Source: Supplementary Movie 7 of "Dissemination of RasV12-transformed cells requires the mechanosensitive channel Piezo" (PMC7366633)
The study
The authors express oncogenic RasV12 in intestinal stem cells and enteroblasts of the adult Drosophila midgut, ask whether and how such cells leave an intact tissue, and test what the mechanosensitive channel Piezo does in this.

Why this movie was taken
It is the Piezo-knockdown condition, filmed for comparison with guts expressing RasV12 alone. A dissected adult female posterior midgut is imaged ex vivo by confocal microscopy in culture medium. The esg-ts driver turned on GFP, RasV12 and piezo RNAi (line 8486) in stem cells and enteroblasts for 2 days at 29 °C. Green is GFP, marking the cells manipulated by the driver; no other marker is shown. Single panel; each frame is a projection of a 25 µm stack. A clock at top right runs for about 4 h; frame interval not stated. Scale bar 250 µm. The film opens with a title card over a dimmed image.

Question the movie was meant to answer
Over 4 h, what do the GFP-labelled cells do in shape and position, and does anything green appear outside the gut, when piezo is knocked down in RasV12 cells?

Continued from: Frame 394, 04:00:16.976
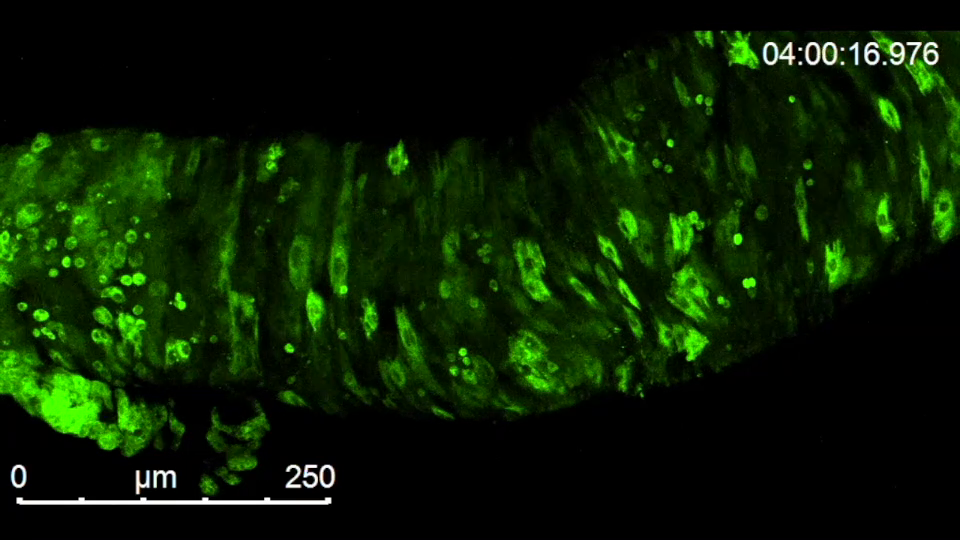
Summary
Intestinal stem cells and enteroblasts sit basally in the fly midgut, against basement membrane and visceral muscle. Here esg-ts drives GFP, RasV12 and piezo RNAi in them. In other work RasV12 promotes growth and division; basal exit would also require crossing matrix and muscle, where Piezo might link membrane tension to calcium.

From the clear view at 8 min, small round cells, many paired, lie among larger cells stretched around the circumference, parallel to circular muscle. Over four hours most keep these shapes and neighbours while the wall carries them. The convex margin draws inward and the bend narrows by 22 min. Posterior cells shear toward the bend, most strongly between 1 h 12 and 1 h 44 min, slow by 2 h 14, then resume as the bend opens to 4 h. Tonic visceral muscle shortening or rolling probably drives this. A few cells change on their own: one compact cell collapses to a speck between 46 and 48 min, a touching pair turns from around the circumference to along the gut by about 2 h 50, and another compact cell grows a small bud from about 2 h 20. No division is resolved.

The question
Partly. Most labelled cells change little in shape: round pairs stay round and joined, and spindle-shaped cells tilt or slim as the wall deforms. They change position by tens of micrometres, but mostly together and in order, so they are carried rather than migrating. No labelled cell body appears newly outside the gut. The marginal speck is subcellular and travels with the wall, and the labelled tissue alongside, probably a Malpighian tubule whose stem cells also express escargot (PMC7093152), was there from the start. In the RasV12-alone movie, round labelled bodies bulge from the margin and small GFP particles lie in the medium by 4 h. A second piezo RNAi line, in its own movie, shows no such bulges at the times checked. This fits a need for Piezo in exit. One gut per movie and a 25 µm projection cannot prove it, or exclude exit on the far side or into the lumen.

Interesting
Large cells carry parallel GFP stripes and comb-like ends, clear at 8 min and persistent at 4 h. Circular muscle may groove their basal surfaces. Comb-like ends also appear in RasV12-alone guts, and cells with the driver alone stretch the same way, so neither feature is specific to piezo loss. I am moderately confident; imaging with muscle, actin and laminin markers, then relaxing the muscle, would test this.

The gut's outer curve shortens over hours without clear rebound, and its outline near the bend narrows by roughly a tenth. This may be tonic muscle contraction or decline ex vivo, and it would load the epithelium mechanically; a change in imaged depth could add to the narrowing. The movement is certain, its cause is not. Muscle calcium imaging, muscle relaxants and deeper stacks of guts without RasV12 would separate these.

The bud on the compact posterior cell has a tip about 2–3 µm wide that ends nearly 5 µm from the cell edge on a faint neck. It may be a residual bleb or protrusion that fails to progress, which would mean piezo knockdown limits such activity without abolishing it. Confidence is low: it is one cell, and the projection hides whether the bud points into matrix, tissue or lumen. Membrane, actin and basement-membrane markers in three dimensions, compared with RasV12 alone, would help.

